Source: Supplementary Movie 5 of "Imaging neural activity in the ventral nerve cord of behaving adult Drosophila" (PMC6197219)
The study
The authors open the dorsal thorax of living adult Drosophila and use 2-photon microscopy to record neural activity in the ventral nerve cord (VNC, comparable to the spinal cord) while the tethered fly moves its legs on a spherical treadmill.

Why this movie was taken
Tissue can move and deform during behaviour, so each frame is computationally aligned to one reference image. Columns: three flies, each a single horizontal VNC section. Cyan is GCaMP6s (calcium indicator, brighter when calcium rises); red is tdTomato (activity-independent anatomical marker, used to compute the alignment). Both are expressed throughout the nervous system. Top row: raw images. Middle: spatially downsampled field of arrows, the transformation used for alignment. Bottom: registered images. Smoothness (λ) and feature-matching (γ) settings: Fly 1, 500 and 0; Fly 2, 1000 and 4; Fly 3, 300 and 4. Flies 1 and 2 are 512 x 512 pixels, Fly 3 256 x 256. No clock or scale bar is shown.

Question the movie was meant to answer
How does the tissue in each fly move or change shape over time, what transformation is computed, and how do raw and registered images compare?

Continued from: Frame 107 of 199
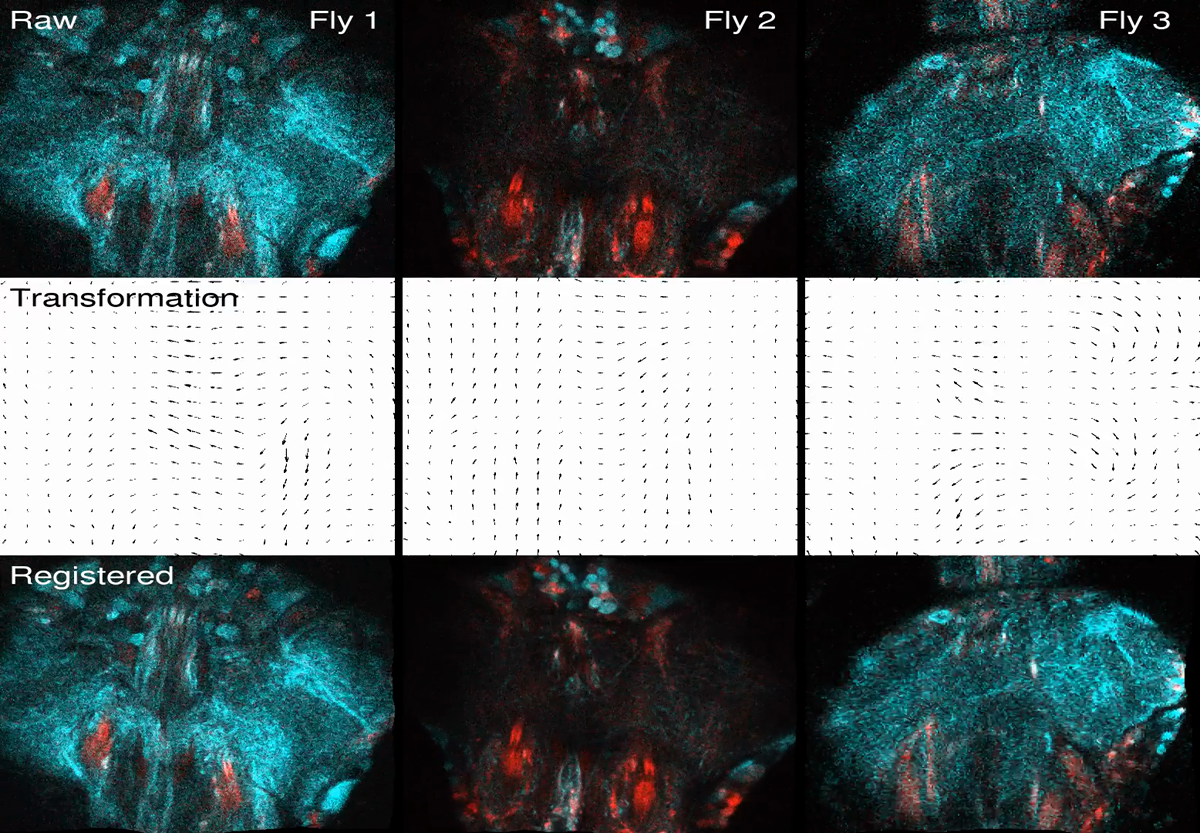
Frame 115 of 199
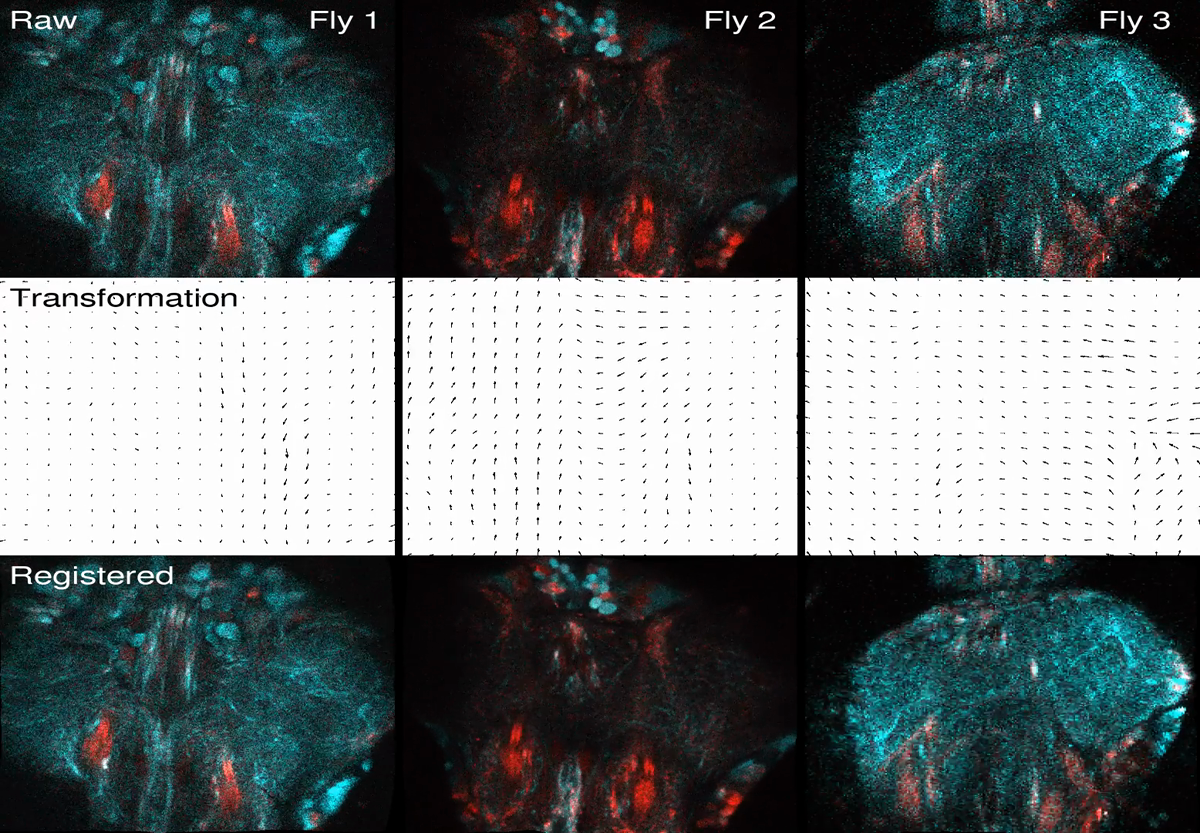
Fly 1's motor circuits end another bout, and the cord recoils before its calcium clears. While GCaMP6s stays high across the neuropil, the deformation turns from mainly sideways to mainly along the body axis and peaks. In the companion recording (Supplementary Movie 2) the fly stops walking at about this point and rubs its stretched forelegs, so a change of movement probably reshapes the bend within one calcium episode. The bend then shrinks sharply within a frame, whereas GCaMP6s fades over several frames with the legs still, uncovering fine transverse fibres. Small profiles beside the lateral soma vanish during the axial bend and return after it, marking a slight plane shift; the soma's own slower dimming looks like calcium clearance.

Fly 3's neuropil peaks on both sides, then eases while the cord bends in rapidly changing patterns. GCaMP6s ends stronger toward the lateral neuropil opposite the previously favoured side, during a broad sideways shift. Recruitment may have switched sides, but the oblique tdTomato branch, lost through the strongest bending, is back in view, so tilt or depth motion could contribute.

Fly 2 keeps its one-sided distortion over a neuropil at its floor, in an unchanging plane, suggesting a held posture without recruitment.

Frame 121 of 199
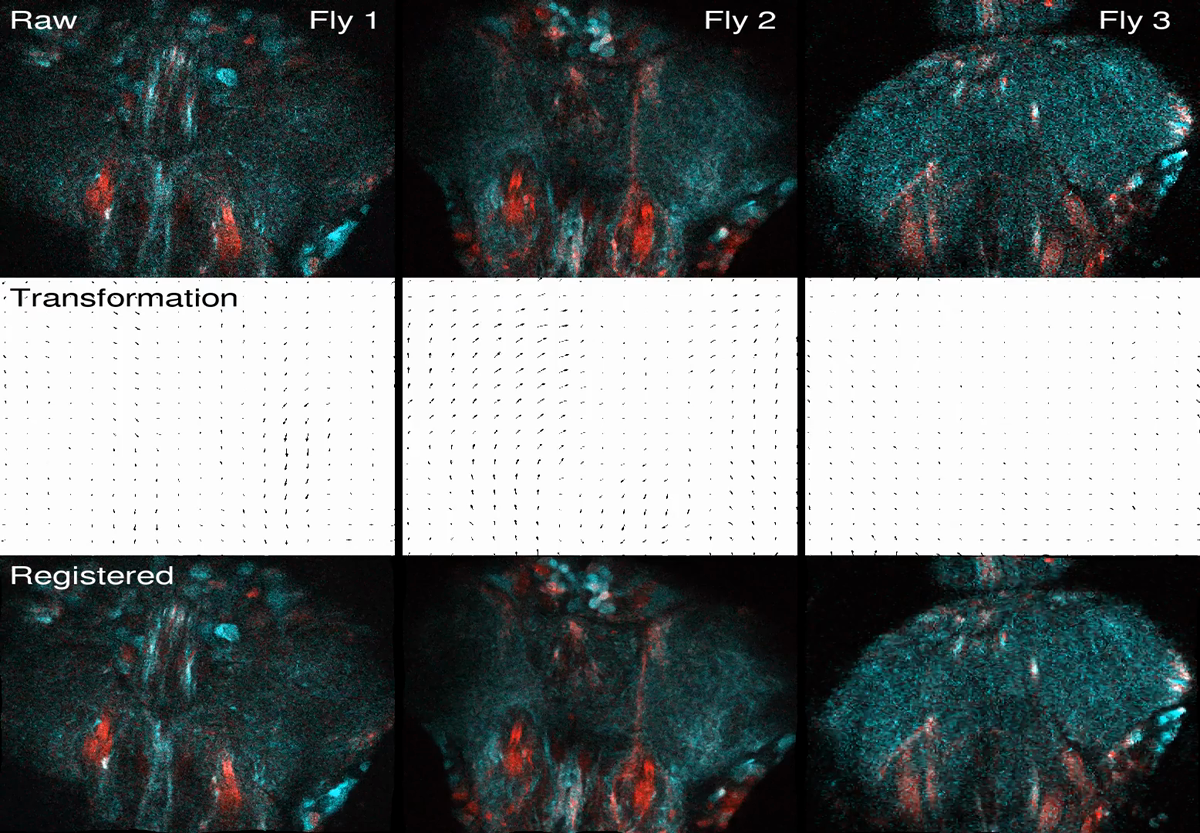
Fly 1's motor circuits settle into a lull, with neuropil GCaMP6s fading gradually while midline fibres and tdTomato tracts persist. Only a small, one-sided bend remains, so the cord is nearly at rest, and the companion recording (Supplementary Movie 2) shows the fly standing still.

Fly 2's circuits leave their long rest. Bending eases, then returns and changes pattern as GCaMP6s climbs over four frames across both sides of the neuropil and around both tracts. The tdTomato pattern stays close to its resting form through most of this climb, so recruitment during a movement is the main cause. A longitudinal tdTomato fibre appears, blurs and sharpens again, showing that the plane also starts to jump.

Fly 3's neuropil dims and the cord returns near its reference within one frame. GCaMP6s then rebuilds, first on the originally favoured side and later on both, as bending grows. The oblique tdTomato branch shortens at the height of the signal and tract profiles change in the strongest bend; a frame later signal and deformation have fallen together. Depth motion may add to the fall, but Fly 3's signal drops this steeply after other bouts too, so its frames may simply be spaced widely enough for GCaMP6s to decay between them.

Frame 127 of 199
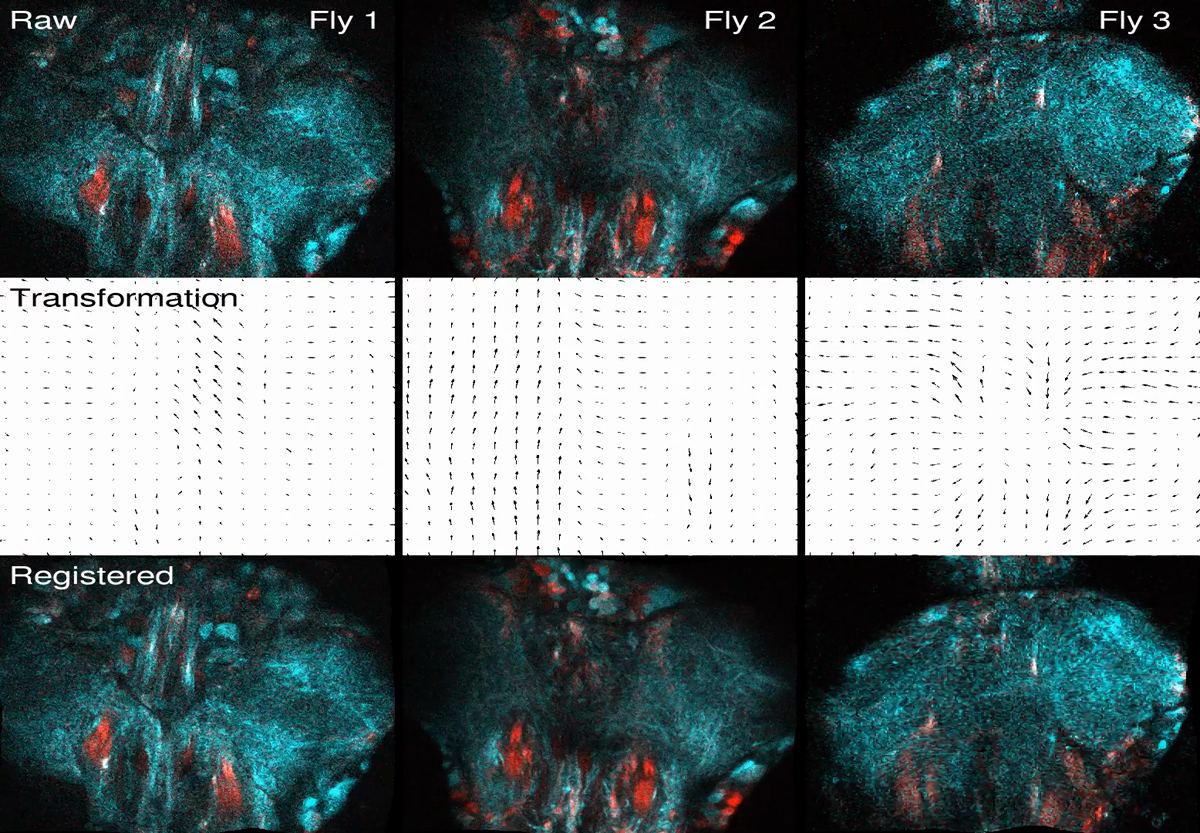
Fly 1's motor circuits leave their lull and enter a new bout almost together with the first movement of the cord. Local bending appears on one side in the same frame as the first slight GCaMP6s rise on the favoured side. A frame later calcium lights the branching lateral neurites and oblique bundle there, then surges on both sides as the bending changes pattern. The tdTomato tracts do not brighten to match, so recruitment is likely, and the companion recording (Supplementary Movie 2) shows the fly start walking. With about one second between frames and slow GCaMP6s, this order cannot separate motor command from leg feedback. A midline cleft opens and profiles beside the lateral soma change, so depth shifts slightly too.

Fly 2's longitudinal tdTomato fibre sharpens, then vanishes as the cord bends on both sides and lateral somata flash into view. The cord settles into one-sided bending near its resting plane, yet neuropil GCaMP6s has risen further and fine lateral fibres stand out, so fresh activation is likely despite the depth jumps.

Fly 3's cord bends briefly with little lasting calcium rise, relaxes, then brightens progressively, mostly on one side, as bending returns. The oblique tdTomato branch fades at the peak again, so depth motion probably accompanies recruitment.

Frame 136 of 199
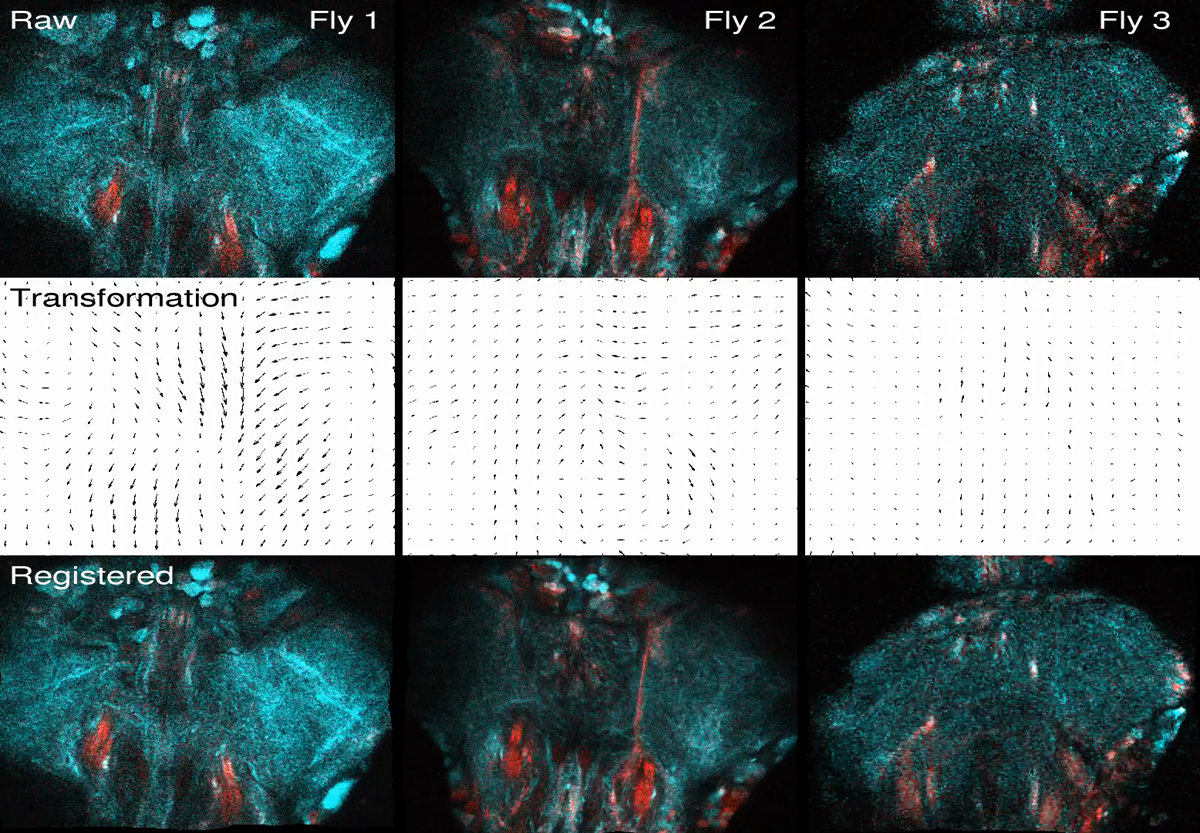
Fly 1's motor circuits stay active while the cord moves into a different, held position. GCaMP6s first spreads across both sides, strongest near the posterior tracts, then eases there and concentrates in the favoured side's lateral neuropil and oblique bundle. Bending nearly vanishes once, then becomes strong along the body axis and stays so for four frames. The companion recording (Supplementary Movie 2) shows walking first and then, during the axial bend, still hind legs and rubbing forelegs, so a new movement probably recruits different neurites and pushes the cord differently. Small profiles beside the lateral soma vanish during the axial bend, leaving a smooth oval, so a slight plane shift may add to the change in pattern.

Fly 2's neuropil stays bright while the cord swings from side to side, then relaxes. Its longitudinal tdTomato fibre is sharp again once correction is small, so the fibre reports depth rather than in-plane bending.

Fly 3's neuropil holds its signal on the favoured side almost to the end while bending varies, then drops within the last frame as the cord relaxes and the oblique tdTomato branch lengthens. The fall resembles its earlier sudden ones and fits rapid calcium clearance between frames, with some depth change.

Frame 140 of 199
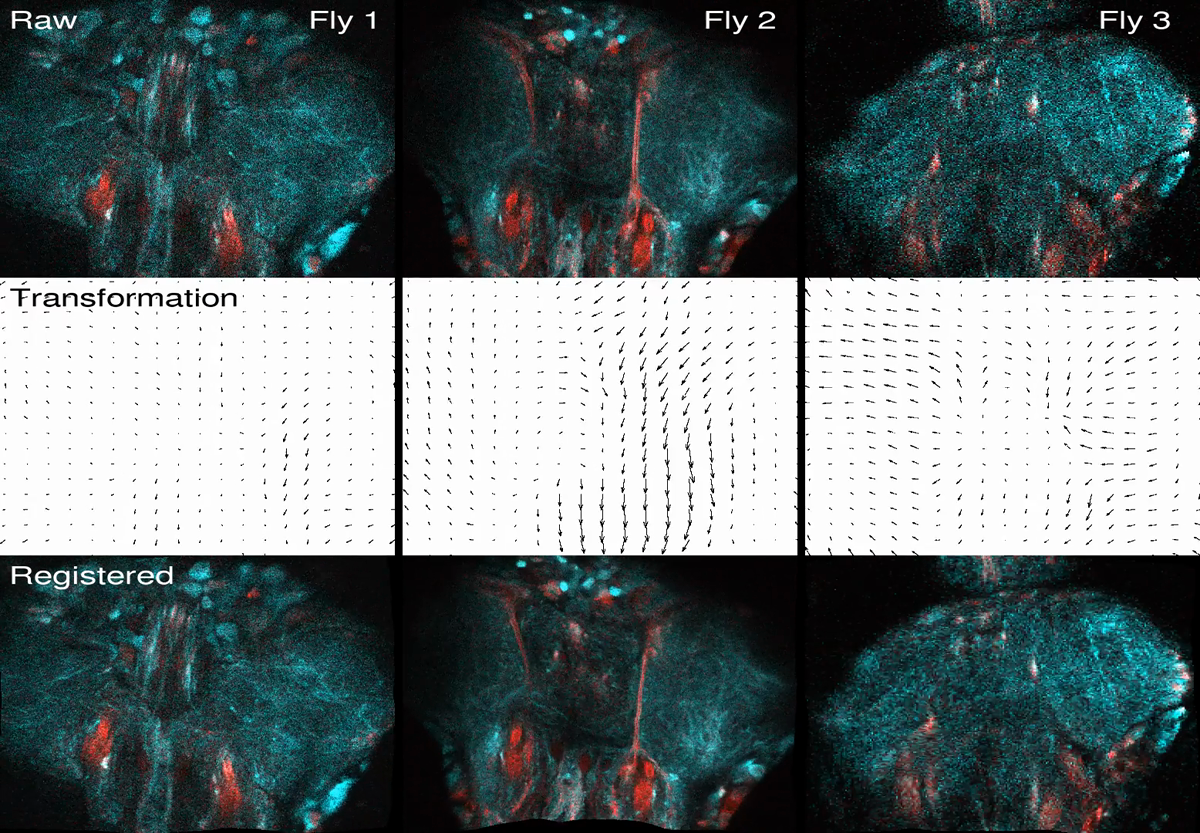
Fly 1's motor circuits wind down from their bout as the cord relaxes. Bending weakens and changes pattern within a frame while GCaMP6s stays high, then falls to a small one-sided remnant. The calcium signal fades over the next frames, leaving fine lateral fibres and steady tdTomato tracts. In the companion recording (Supplementary Movie 2) the forelegs stop rubbing as the bend goes and the fly then stands still, so the fade again reflects calcium clearance plus slow GCaMP6s decay. The lateral soma dims in step, more slowly than the bend relaxes.

Fly 3's signal first finishes its fall, and then its neurons begin a new activation before the cord visibly moves. GCaMP6s rises in the neuropil of one side while correction is still small, then brightens on both as a broad, uneven shift appears. That order makes early recruitment likely, perhaps motor commands preceding movement. The oblique tdTomato branch fades only with the shift, so depth may add to the later rise.

Fly 2's longitudinal tdTomato fibre blurs during two-sided bending, then returns sharply with its partner under strong bending along the body axis. Neuropil GCaMP6s stays on its high plateau throughout, so depth jumps within an active spell without setting the overall signal.

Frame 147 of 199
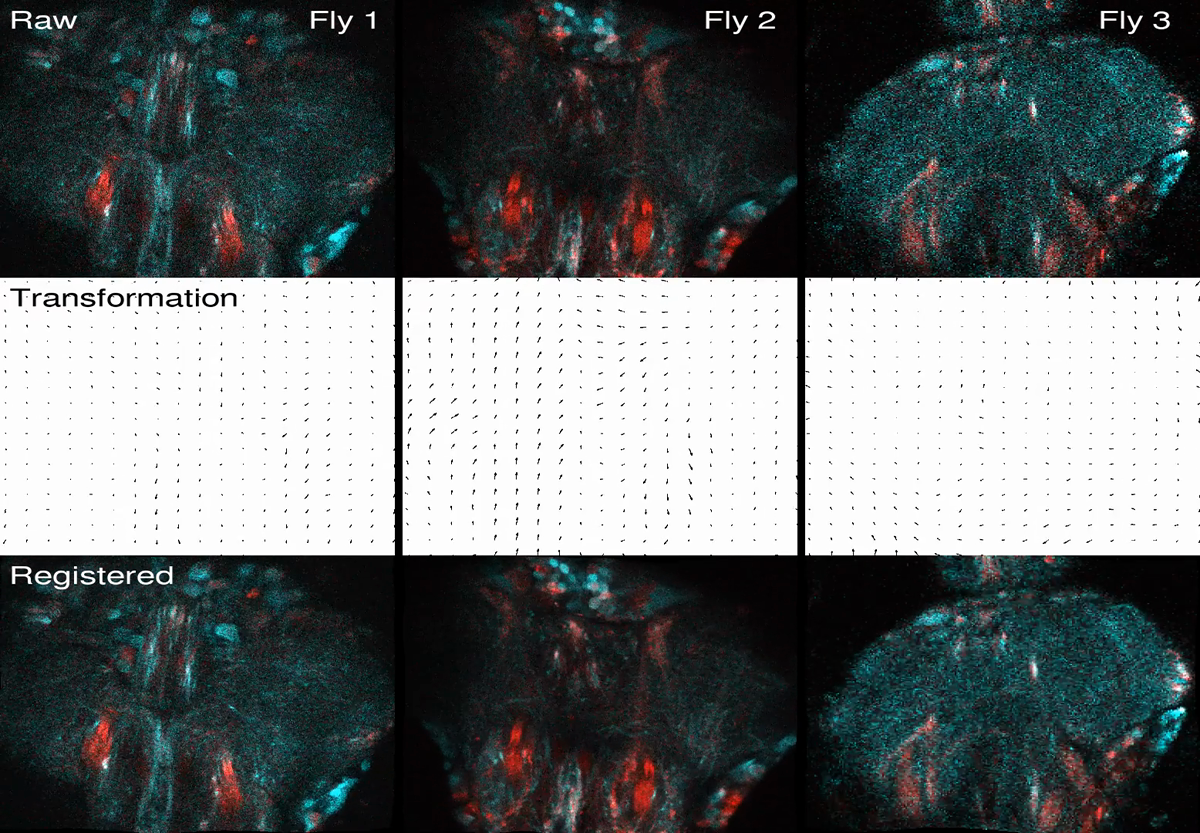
Fly 3's motor circuits reach the plateau of their bout before the cord bends most. GCaMP6s climbs across both sides, strongest in the favoured lateral neuropil, and stays high as in-plane correction eases and then peaks. The signal falls on the favoured side while the cord is still strongly bent, and within the next frame the cord springs back near its reference, leaving an evenly dim neuropil. The oblique tdTomato branch is lost through most of the plateau, but it reappears for a frame while calcium is still high and the bend is weaker. The high signal therefore does not depend on the plane that hides the branch, which supports true recruitment, perhaps of leg motor or sensory neurites, with tilt or depth motion alongside.

Fly 2's circuits quiet. The cord leaves its strong bend along the body axis for a weaker distortion on the opposite side, and the longitudinal tdTomato fibre and its partner blur away. The tdTomato pattern then holds steady near its resting form while GCaMP6s keeps fading smoothly on both sides, so silencing with slow GCaMP6s decay explains the dimming better than a new depth.

Fly 1's neuropil keeps fading over a nearly still cord, consistent with the bout's calcium clearing; the companion recording (Supplementary Movie 2) shows still legs.

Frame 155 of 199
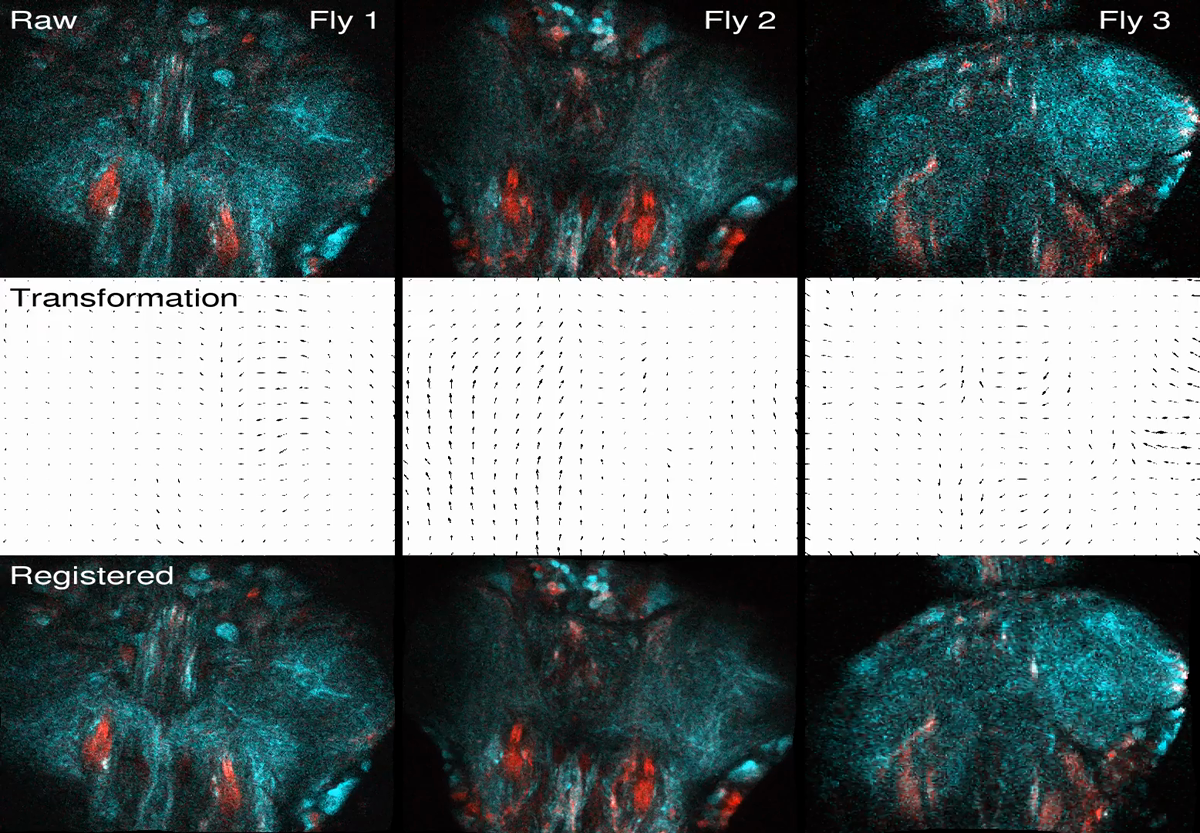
Fly 1's motor circuits leave a quiet spell, and this time calcium rises before clear new bending. Branching neurites in the favoured lateral neuropil brighten while correction is still a small remnant; a frame later GCaMP6s rises on both sides and bending gathers around those neurites. Bending that feeds back on the cord therefore need not start a bout. In the companion recording (Supplementary Movie 2) the fly stands still until about the first calcium rise and then steps. The lateral tdTomato tracts persist without matching the rise.

Fly 3's neuropil rests, then brightens on its favoured side as a broad shift begins. GCaMP6s spreads to both sides with uneven bending, then weakens slightly on the less-favoured side while the other stays high. The oblique tdTomato branch remains visible, supporting real, asymmetric recruitment, perhaps of leg circuits.

Fly 2's dimming reaches its low point and then reverses. GCaMP6s begins to climb and goes on rising for several frames on both sides. The longitudinal tdTomato fibre appears faintly, fades, then returns with its partner during strong bending along the body axis, and both vanish as the bend eases. The climb runs steadily through these jumps in depth, so a new bout of activity is the likelier cause.

